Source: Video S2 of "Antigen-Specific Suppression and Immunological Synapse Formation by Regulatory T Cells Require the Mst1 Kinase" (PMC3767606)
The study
The authors compare regulatory T (Treg) cells from normal mice and mice lacking the kinase Mst1, testing suppression and contacts with antigen-presenting cells or artificial membranes.

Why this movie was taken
It shows Mst1+/+ (wild-type) Foxp3+ OT-II mouse Treg cells, whose receptor recognises an OVA peptide, on a glass-supported lipid bilayer carrying OVA peptide/I-Ab (peptide-MHC), ICAM-1 and CD80. Companion movies show naive T cells and Mst1-/- Treg cells. Upper left, DIC; upper right, peptide-MHC (Alexa488, green, epi-illumination); lower left, IRM (interference reflection, showing close contact with the bilayer); lower right, merge of peptide-MHC (green) and ICAM-1-Cy3 (red, TIRF). The green and red labels are on bilayer molecules; CD80 has no stated label. Cells were sorted by Foxp3-GFP, so GFP might add to green (not stated). Printed clock 01:10 to 21:17, apparently min:s; 35 frames, about 35 s apart if evenly spaced. Scale bar 5 µm.

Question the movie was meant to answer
Do these cells contact the bilayer, how are peptide-MHC and ICAM-1 arranged beneath them, and how do cells and contacts behave over time?

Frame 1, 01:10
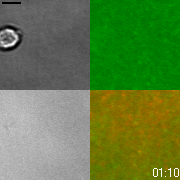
A regulatory T cell is settling onto an artificial antigen-presenting surface but has barely, if at all, made close contact with it. The bilayer stands in for an antigen-presenting cell: its peptide-MHC engages the OT-II receptor, ICAM-1 binds the integrin LFA-1, and CD80 binds CD28 or CTLA-4. Because these ligands can diffuse in the membrane, a T cell that binds them can gather them beneath itself. In other T cells, receptor signalling activates LFA-1, actin spreads the cell, and inward flow carries receptor–peptide-MHC clusters to the centre, ringed by LFA-1–ICAM-1: the immunological synapse. Mst1 is known to support LFA-1 adhesion in lymphocytes, so this wild-type cell shows what adhesion and ligand sorting look like with the kinase present.

Now the Treg, partly outside the field, is still compact and rounded, about 6 µm across, with a small protrusion on one side that may be probing its surroundings. IRM shows no broad dark footprint, only a faint speck under the cell that could be a first touch point. ICAM-1 shows no enrichment beneath the cell, so no synapse has formed. The peptide-MHC channel carries a faint, diffuse glow about as wide as the cell. With so little contact, this is more likely Foxp3-GFP, autofluorescence or light bent by the rounded cell than gathered ligand, so weak, cell-sized signals in this channel need caution.

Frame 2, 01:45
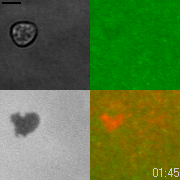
The Treg has now attached: within 35 s it has gone from barely touching the bilayer to a broad adhesive contact. IRM shows a dark, notched footprint about 7–8 µm across, some 40 µm² in area, under nearly the whole cell. Actin-driven spreading probably pushed the lobed edge outward. Assuming it is the same cell, its body also shifted about 4 µm, so it may have crawled or drifted before anchoring.

ICAM-1 is enriched in a continuous patch under much of the footprint, most simply because LFA-1 is binding and trapping it. The patch stops short of one lobe, on the side toward which the cell moved. That may be newer contact where ICAM-1 has yet to accumulate, or the cell moved between channels.

Peptide-MHC shows no gathering; it is slightly dimmer beneath the footprint than around it. The close contact may partly exclude it, or receptors may already be moving it into clusters too small to resolve, although an optical effect of the cell on the epi-illumination could contribute. ICAM-1 forms no ring, so this is adhesion without a mature synapse.

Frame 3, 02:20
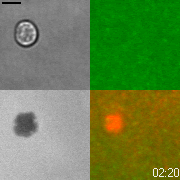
The Treg has stopped spreading outward and is consolidating its contact, with LFA-1 probably still trapping ICAM-1. The notch in its footprint has filled and the side lobes have drawn in, leaving a compact, scalloped contact about 6–7 µm across, centred almost where it was. The cell has therefore anchored, probably as actin protrusion and retraction remodel its edge.

ICAM-1 is now brighter, averaging about one and a half times the bilayer level, and packed into a patch about 5 µm wide. The patch lies inside the footprint, so the outer margin makes close contact without matching ICAM-1 enrichment; inward actin flow may be gathering LFA-1–ICAM-1 bonds.

Peptide-MHC remains slightly dimmer beneath the contact than outside it. One faint peptide-MHC speck coincides with a small ICAM-1-poor spot near the patch's edge. It could be an early receptor cluster excluding ICAM-1, but it barely exceeds background specks. There is still no central cluster or ring.

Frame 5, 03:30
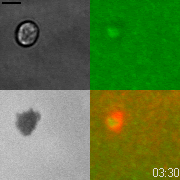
The Treg has sorted its ligands into an immunological synapse: a peptide-MHC cluster about 3 µm across now fills a gap in the ICAM-1 patch. By 02:55 a faint cluster sat inside a nearly complete ICAM-1 ring, and by 03:30 it had brightened and grown. It lies roughly 1 µm further in than the earlier speck, which supports that speck as an early receptor cluster, probably carried inward by actin flow. The match to the ICAM-1 gap argues against stray Foxp3-GFP. In other T cells, short receptor–peptide-MHC bonds and longer LFA-1–ICAM-1 bonds segregate in this way.

The contact then lost its symmetry. The footprint went from rounded at 02:55 to wedge-shaped, with pointed lobes on one side, probably new actin protrusions. ICAM-1 thickened toward that side and thinned opposite, while the peptide-MHC cluster stayed in place and became off-centre. The cell may be starting to crawl, or its edge may simply be fluctuating.

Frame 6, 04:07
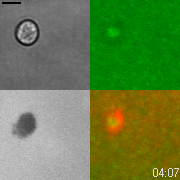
The Treg is holding its synapse while remodelling the contact edge around it. The pointed lobes seen at 03:30 have withdrawn, leaving a smoother oval footprint about 5 by 7 µm, and a small, paler extension has appeared on roughly the opposite side. It is probably a new actin protrusion not yet pressed tightly to the bilayer, although a trailing, detaching edge would look similar. The cell body has barely moved, so edge fluctuation now fits the earlier lobes better than crawling.

The peptide-MHC cluster stays in place, about 3 µm across and no clearly brighter, so receptor engagement probably persists with little net gathering. ICAM-1 remains a lopsided crescent around it, strong on one flank and weak on the other, which suggests LFA-1 binding is still uneven. One end of the crescent reaches just beyond the footprint, where a lobe had been; ICAM-1 may be lagging behind the retreating edge, or the channels were captured at slightly different moments.

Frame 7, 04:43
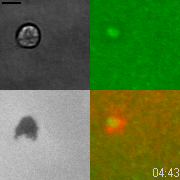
The Treg is breaking the symmetry of its synapse again: its body and adhesive contact shift while the peptide-MHC cluster stays behind. Over 36 s the cell body moves about 1 µm. The footprint retreats by a similar distance on one side and sends out two pointed lobes flanking a notch on the side it moves toward, probably actin protrusions. The small extension seen at 04:07 is no longer distinct.

ICAM-1 enrichment shifts the same way: one arm of the crescent has faded, leaving an arc around the cluster's forward side. LFA-1 is probably releasing ICAM-1 at the retreating edge while holding it further forward. The new lobes show little ICAM-1 enrichment, so binding may lag behind protrusion there.

The peptide-MHC cluster has brightened by about 15% without changing size, so receptors are still gathering ligand into it, but it now sits toward the rear of the contact. This weakens my preference at 04:07 for edge fluctuation alone; slow crawling is plausible, though one 1 µm step does not establish it.

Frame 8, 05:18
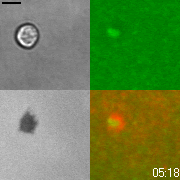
The Treg has reversed its contact rather than crawling on: it pulls back the two lobes it had just extended and probes the opposite way, while its synapse stays anchored. The lobed margin retreats about 2 µm, and a pointed extension of similar length appears on the far side, probably a new actin protrusion. The footprint narrows from about 6 to 5 µm, yet the cell body barely moves. This weakens the slow crawling I considered at 04:43 and favours alternating edge protrusion and retraction.

ICAM-1 enrichment follows the reversal, fading beside the withdrawn lobes and reappearing toward the new extension, which suggests LFA-1 bonds turn over within about 35 s. The enrichment now forms a C around the peptide-MHC cluster, open on one flank, so the ring remains incomplete.

The peptide-MHC cluster keeps its place, size and approximate brightness. Because the contact shifted around it, the cluster now lies near one side rather than at the rear. Receptor engagement probably persists, with little net gathering.

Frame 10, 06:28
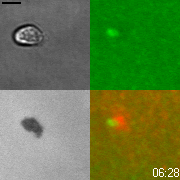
The Treg is polarising: it is stretching out and turning its ringed synapse into a front-to-back arrangement. At 05:53 it probed with a narrow protrusion reaching about 2 µm and ending in a small adherent foot. By 06:28 the foot was gone, but the same side had become a thinner, tapered front with a broad, angled contact lobe, probably actin-driven. The body has lengthened to about 8 µm, and its rounded rear overhangs the footprint by about 2 µm, so adhesion has probably been released there.

The ICAM-1 C has opened into a patch on the forward side, suggesting that LFA-1 binding now favours the front. The peptide-MHC cluster barely moves and keeps its size but is about a fifth brighter than at 05:18 and roughly half again as bright as at 03:30, so receptors have kept gathering ligand throughout the shape changes. It now lies at the trailing edge of the contact, partly beyond it.

In other T cells, such asymmetry marks a motile synapse, or kinapse. This revives the crawling idea from 04:43, but both ends have extended and the cell's centre has hardly moved.

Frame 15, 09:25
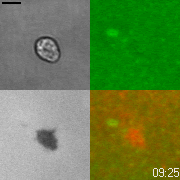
The Treg has broken out of its synapse and crawled away, leaving most of its peptide-MHC cluster behind and apparently dragging a small part along. It first drew in its rear, then pushed a narrow, adherent lobe forward around 08:14, probably by actin protrusion. The body followed, moving about 6 µm in three minutes. This confirms the crawling I doubted at 05:18.

The ICAM-1 patch moves with the footprint, although ICAM-1 stays in the bilayer, so LFA-1 is probably binding at the front and releasing at the rear. The patch is filled and ringless.

The main cluster stays put, now roughly 4 µm behind the contact edge. At 08:50 it stretches toward the departing cell, near a thin IRM strand from the cell's rear. By 09:25 it has lost about a fifth of its 08:14 signal, and a faint separate speck sits within about 0.5 µm of the cell's trailing margin, with only a faint adherent mark left at the cluster. Probably a membrane tether broke, leaving receptor-bearing membrane that holds most of the peptide-MHC while the cell pulled a fragment away. Other T cells breaking symmetry leave receptor-bearing vesicles that are partly dragged (PMC6748831). Immobilised bilayer ligand could explain the part that stays, and the speck could be new clustering.

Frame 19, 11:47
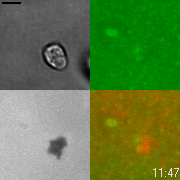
The Treg is slowing while it carries and enlarges a small peptide-MHC cluster at its rear. It moved about 3 µm in 2 min 20 s, roughly half its earlier pace. At 10:36 it stretched to about 9 µm, its blunt front reaching beyond a two-lobed footprint, so the tip was not tightly attached. By 11:11 it had rounded up, probably because actomyosin contraction pulled the unanchored front back. Its footprint then changed direction through short lobes and is now star-shaped, suggesting competing protrusions rather than one stable front.

The faint peptide-MHC speck seen at the trailing margin at 09:25 keeps pace with it, travelling about 4 µm and staying within roughly 0.6 µm of the contact. It also brightens by about half, mostly by 11:11, so receptors at the rear probably both drag bound ligand and gather more. Repeated new clustering along the moving rear would look similar. By 11:47 a fainter second speck lies along the same margin, beside rather than within the ICAM-1 patch. ICAM-1 still follows the contact without forming a ring, so no second synapse has assembled.

The abandoned peptide-MHC cluster persists in place, which still fits left-behind receptor-bearing membrane or immobilised ligand.

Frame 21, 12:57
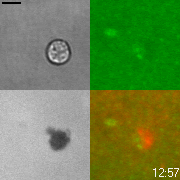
The Treg is re-establishing a broader but still lopsided contact, with its ligands partly sorted again. The body rounded up by 12:22 while the footprint stretched into two lobes about 7–8 µm long, so contact extended along one side, probably by actin protrusion, even as the cell above became compact. By 12:57 the footprint has gathered into a rounder area and grown to about 32 µm², from 23 µm² at 11:47, without becoming darker, so the cell holds more surface rather than a closer gap. Two paler projections remain, either fresh protrusions or retracting edges. The body has shifted about 1.5 µm, roughly sideways to its earlier path, so the cell is turning and has not fully stopped.

ICAM-1 has brightened and broadened into a crescent, suggesting more LFA-1 binding. The two peptide-MHC specks lie in its concave side, and one is now tighter and brighter, consistent with continued receptor clustering. Neither moved far while the cell shifted. There is still no closed ring or central cluster, so this resembles the asymmetric contact before the cell left rather than a rebuilt synapse. The abandoned cluster persists.

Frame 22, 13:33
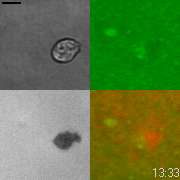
The Treg has resumed crawling, so the broader contact at 12:57 was only a pause. In 36 s its body moves about 2 µm and changes from round to pear-shaped, about 8 µm long with a tapered front. Beneath that front, the footprint sends out a lobe that advances its edge by about 3 µm, probably by actin-driven protrusion, while the projection on the opposite side has withdrawn.

The ICAM-1 crescent loses its rear arm and becomes a dimmer patch under the main contact, further forward. LFA-1 is probably releasing ICAM-1 at the rear and binding it anew ahead; the new lobe shows little enrichment, so binding seems to lag behind protrusion there too.

The two peptide-MHC specks now lie just behind the trailing edge and begin to differ. One keeps its place and brightness. The other dims where it was and is drawn out about 1 µm toward the departing cell, as the first cluster was at 08:50, so the rear is probably pulling on receptor-bound ligand again. The speck that stays may be held by shed receptor-bearing membrane, although stuck ligand remains possible. The first abandoned cluster persists.

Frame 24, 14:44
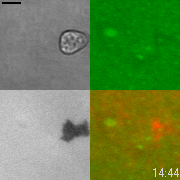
The Treg keeps crawling but switches its leading edge on the way, so its polarity is unstable. By 14:09 it had largely drawn in the lobe seen at 13:33 and stretched to about 9 µm at a steep angle to it, with a pointed adherent protrusion. By 14:44 that extension had shortened, probably by actomyosin contraction, and a broad new lobe, probably actin-driven, had spread back toward the earlier heading. The body moved about 3 µm net in 71 s.

ICAM-1 follows the main contact and brightens there but is only weakly enriched under the new lobe, so LFA-1 binding again seems to lag behind protrusion.

The two peptide-MHC specks now part. One stays fixed, about 3 µm behind the contact. The other advances about 1 µm by 14:09 and nearly 2 µm by 14:44, staying within 0.5 µm of the contact, and now sits at a pointed rear corner of the footprint. Its stepwise movement with the rear favours dragging by receptors at the trailing edge, although fading and reassembly could look similar.

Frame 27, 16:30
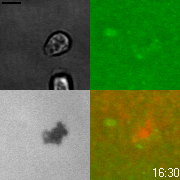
The Treg has reversed its polarity and crawled back over ground it had just left, confirming that no single front is stable. It first aligned its contact with the old heading, into a bar at least 8 µm long that reached the field's edge by 15:19. By 15:54 the former rear had sent out a thin adherent protrusion ending in a small foot, and the body had retreated about 3 µm. Now about 4 µm behind its 14:44 position, the cell tapers over a paler lobe, probably actin-driven, at the new front.

ICAM-1 stretched along the bar, then regathered beneath the main contact, consistent with LFA-1 continually rebinding.

The fainter peptide-MHC speck was still at the contact's margin at 15:19, another 1.5 µm or so further on but weaker. After the reversal only scattered traces lie along the margin and new rear, so the dragged ligand has probably dispersed as that edge stopped being the rear. The contact now nearly touches the fixed speck, without visible regrowth of that cluster. The first cluster persists.

A second cell entered nearby at 15:54, where a dark patch at the field's edge shows that it briefly touched the bilayer. It has no clear footprint now; whether it influenced the reversal cannot be judged.

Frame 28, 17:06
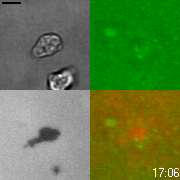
The Treg keeps the reversed polarity and commits to its new front, so this reversal is more than a brief probe. Its body moves nearly 3 µm in 36 s, and the paler lobe of 16:30 is replaced by a narrow, closely adherent protrusion about 4–5 µm long. Its thin tip reaches beyond the visible body, probably driven by actin. The former side lobes have gone, leaving a smooth main contact, probably as the rear edge retracts.

ICAM-1 stays beneath the main contact but now also extends weakly along the protrusion, so LFA-1 is probably binding there already. The lag seen in earlier lobes is therefore not constant.

A small peptide-MHC speck has sharpened inside the contact's margin, with fainter ones nearby, suggesting renewed receptor microclustering but no central cluster. The fixed speck and the first abandoned cluster stay put.

The second cell touches the bilayer again, now through a small footprint about 2 µm across without convincing enrichment of either ligand.

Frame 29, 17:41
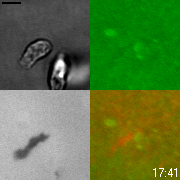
The Treg is crawling persistently behind its new front, with its ligands again separated front to back. Its body advances about 3.5 µm and elongates to roughly 10 µm. The narrow protrusion has widened into an adherent foot joined to the rear by a slim contact bar, probably as actin spreads the front and adhesion is released behind.

ICAM-1 enrichment moves into the middle of the bar, largely along the earlier protrusion. It fades out toward the new foot, so LFA-1 binding lags there again.

The small peptide-MHC specks inside the old margin have given way to a diffuse patch about 2 µm across, now at the trailing tip of the contact. The signal there has roughly doubled, so receptors swept rearward have probably both merged and gathered more ligand. The fixed speck and first cluster persist.

The second cell has lengthened beside the Treg's rear, but its footprint has shrunk to a faint trace, so its renewed adhesion was brief. A blurred, out-of-focus shape next to it is probably a third cell arriving above the bilayer.

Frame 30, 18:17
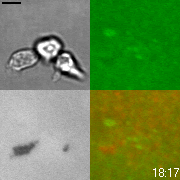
The Treg keeps crawling on its reversed heading, mainly by bringing its rear up to the foot it planted at 17:41. The body advances about 4 µm and shortens from roughly 10 to 8 µm, while the footprint's front edge barely moves. The slim contact bar has collapsed into a compact patch with a pointed tail, probably through actomyosin contraction as rear adhesion is released.

ICAM-1 now lies under this forward contact, so LFA-1 binding has caught up with the foot, which was poorly enriched 36 s ago.

The diffuse peptide-MHC patch stays behind the withdrawing tail. It breaks up into smaller specks and dims by about a third but keeps its place, so part of the ligand has probably dispersed and part is left behind, as with the first cluster. The fixed speck and first cluster persist.

Two neighbours now lie behind the Treg, one abutting its rear. That cell shows no footprint, so it probably rests above the bilayer; the other has a small adhesion about 2 µm long, without clear ligand gathering. Which one is the earlier second cell is uncertain.

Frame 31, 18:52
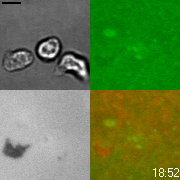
The Treg keeps crawling on the reversed heading, but now by moving its front out again, the complement of the rear retraction at 18:17. The footprint's leading edge, almost stationary then, advances about 2 µm and broadens, probably through renewed actin protrusion. Its trailing tip withdraws by about 2 µm, so adhesion is being released behind. The body moves only about 1–1.5 µm, slower than before, and two pointed projections flanking a notch suggest competing edges again.

ICAM-1 shifts forward with the main contact, consistent with LFA-1 rebinding, but forms no ring. The peptide-MHC specks left behind the cell stay in place. They look somewhat brighter now, but the rounded neighbour lies above them and cell bodies can add a faint diffuse glow, so this is not good evidence of new clustering. The fixed speck and first cluster also remain, with no new gathering under the Treg.

The abutting neighbour has rounded up and separated from the Treg, with at most a faint touch point. The other has lost its small adhesion, leaving a trace near a thin veil-like protrusion, so neither holds a stable contact.

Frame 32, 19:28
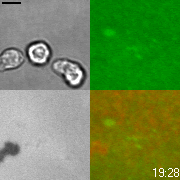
The Treg keeps crawling on its reversed heading, now mostly by retracting its rear, while a new adherent arm leaves the field. Its trailing edge advances nearly 3 µm in 36 s and the footprint's pointed rear projection is withdrawn, leaving a rounded patch, probably as actomyosin contraction releases adhesion. The arm is probably actin-driven and suggests the competing edges of 18:52 have resolved into one front, although its tip is now out of view.

ICAM-1 remains under and just ahead of the rounded patch but is weak along the visible outer arm, so LFA-1 binding again seems to lag behind protrusion. The first peptide-MHC cluster and the specks behind the cell stay put, with no new gathering under the visible contact.

The rounded neighbour follows the Treg by about 2.5 µm without a clear footprint; drift or a weak cell–cell link could explain this. The other neighbour has withdrawn its veil and become two-lobed, and its adhesive trace has gone.

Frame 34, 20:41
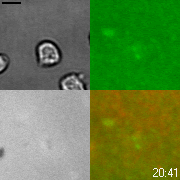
The Treg keeps crawling on its reversed heading and has almost left the field, so the polarity set by 16:30 has lasted about four minutes. Its rear edge advances about 1.5 µm by 20:04 and another 2.5 µm by 20:41. The footprint's rear withdraws in step, first narrowing to a small lobe, probably as actomyosin contraction peels adhesion away. ICAM-1 enrichment leaves with it, consistent with LFA-1 unbinding at the rear; the front is out of view.

The rounded neighbour first edges about 1 µm further after the Treg, then moves about 3 µm back and becomes dome-shaped, which argues against a lasting cell–cell link. It now sits over peptide-MHC specks the Treg left behind, with a faint IRM trace beneath it, so it may be starting to touch the bilayer. Both specks look brighter than at 20:04, but they were there earlier and a faint diffuse glow accompanies this cell, so new receptor clustering is doubtful.

The other neighbour elongates, then shortens and moves partly out of view. The first abandoned cluster persists, with no clear loss over this interval.

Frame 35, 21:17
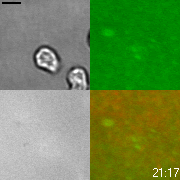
The original Treg has now crawled out of the field, taking its contact and ICAM-1 enrichment with it, so the ICAM-1 gathering depended on the cell being present. Much of its peptide-MHC stays behind: the first cluster still sits where the synapse formed, and a faint IRM mark there fits retained receptor-bearing membrane, although immobilised bilayer ligand remains possible. LFA-1 bonds therefore turn over as the cell moves, whereas part of its peptide-MHC is left almost fixed.

The dome-shaped neighbour fails to consolidate its tentative touch. It shifts about 1.5 µm and tapers toward the other neighbour, while the faint IRM trace beneath it disappears. The peptide-MHC specks around and beneath it do not grow, and ICAM-1 does not gather, which weakens the receptor clustering I considered at 20:41. It may be probing, or drifting above the bilayer. The other neighbour comes further into view with a rounded end and narrower waist, also without a clear footprint.

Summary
A T cell can gather diffusing bilayer ligands: its receptor clusters peptide-MHC, while LFA-1 traps ICAM-1. This wild-type Treg cell had barely touched the bilayer at 01:10, then adhered and enriched ICAM-1 by 01:45, with peptide-MHC slightly depleted beneath it. A peptide-MHC cluster with a nearly complete ICAM-1 ring formed by 02:55. The ring opened into a shifting crescent from 03:30 while the cluster kept growing, by about half by 06:28, and the cell edge alternately extended and withdrew, probably through actin and actomyosin. The cell polarised around 06:28, then crawled off by 09:25. It left most of its peptide-MHC behind and apparently dragged a small part at its rear, while ICAM-1 enrichment travelled with it; LFA-1 bonds therefore probably turned over. It slowed and enlarged small rear specks at 11:11–12:57, but formed no second ring. It resumed crawling at 13:33, reversed between 15:19 and 16:30, and held that heading until it had left by 21:17. Neighbours arriving from 15:54 made only brief or doubtful contacts.

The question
The movie answers clearly for one cell and only partly for wild-type Treg cells generally. IRM shows close contact from 01:45 until the cell leaves the field. Peptide-MHC sits within a nearly complete ICAM-1 ring at 02:55 and beside an ICAM-1 crescent at 04:43, so a synapse forms but soon becomes asymmetric. By 09:25 the cell is migrating over a ringless ICAM-1 patch; at 12:57 specks lie beside a crescent, and at 17:41 ligands are separated front to back. In the companion movies, a naive T cell keeps a central cluster with surrounding ICAM-1 for over 50 minutes without crawling off. An Mst1-/- Treg cell makes a smaller footprint with intermittent ICAM-1 and no peptide-MHC cluster. This fits a need for Mst1 in adhesion and ligand sorting, as in other T cells lacking Mst1 and Mst2 (PMC5376635), but it is one cell each. Suppression is not tested here.

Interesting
1. The first peptide-MHC cluster remains for about twelve minutes after the cell leaves it, with a faint IRM mark absent at 01:10. It stretched toward the cell at 08:50 and lost about a fifth of its signal by 09:25, as a speck began travelling with the cell's rear. Other T cells leave, and partly drag, receptor-bearing vesicles when symmetry breaks (PMC6748831). The persistence is clear; shed membrane is moderately likely, and immobilised ligand remains possible. Label receptor and membrane, and photobleach the cluster.

2. New adherent lobes often lack ICAM-1 enrichment (04:43, 17:41), which can follow within about 36 s (18:17). Protrusion may precede LFA-1 activation. Confidence is moderate, because channel timing is unknown and 17:06 is an exception. Image active LFA-1, actin and IRM simultaneously, with and without LFA-1 blockade.

3. This Treg abandons its ringed synapse within minutes and never rebuilds it, although Tregs on bilayers are reported to form longer-lived synapses than effector T cells (PMC4740375). Loss of actin-generated tension breaks synapse symmetry in other T cells (PMC7049817); receptor loss with shed membrane could also favour crawling. The behaviour is clear in this cell, but the explanation is speculative. Track actin, surface receptor and calcium in many cells while varying peptide-MHC and CD80 density.

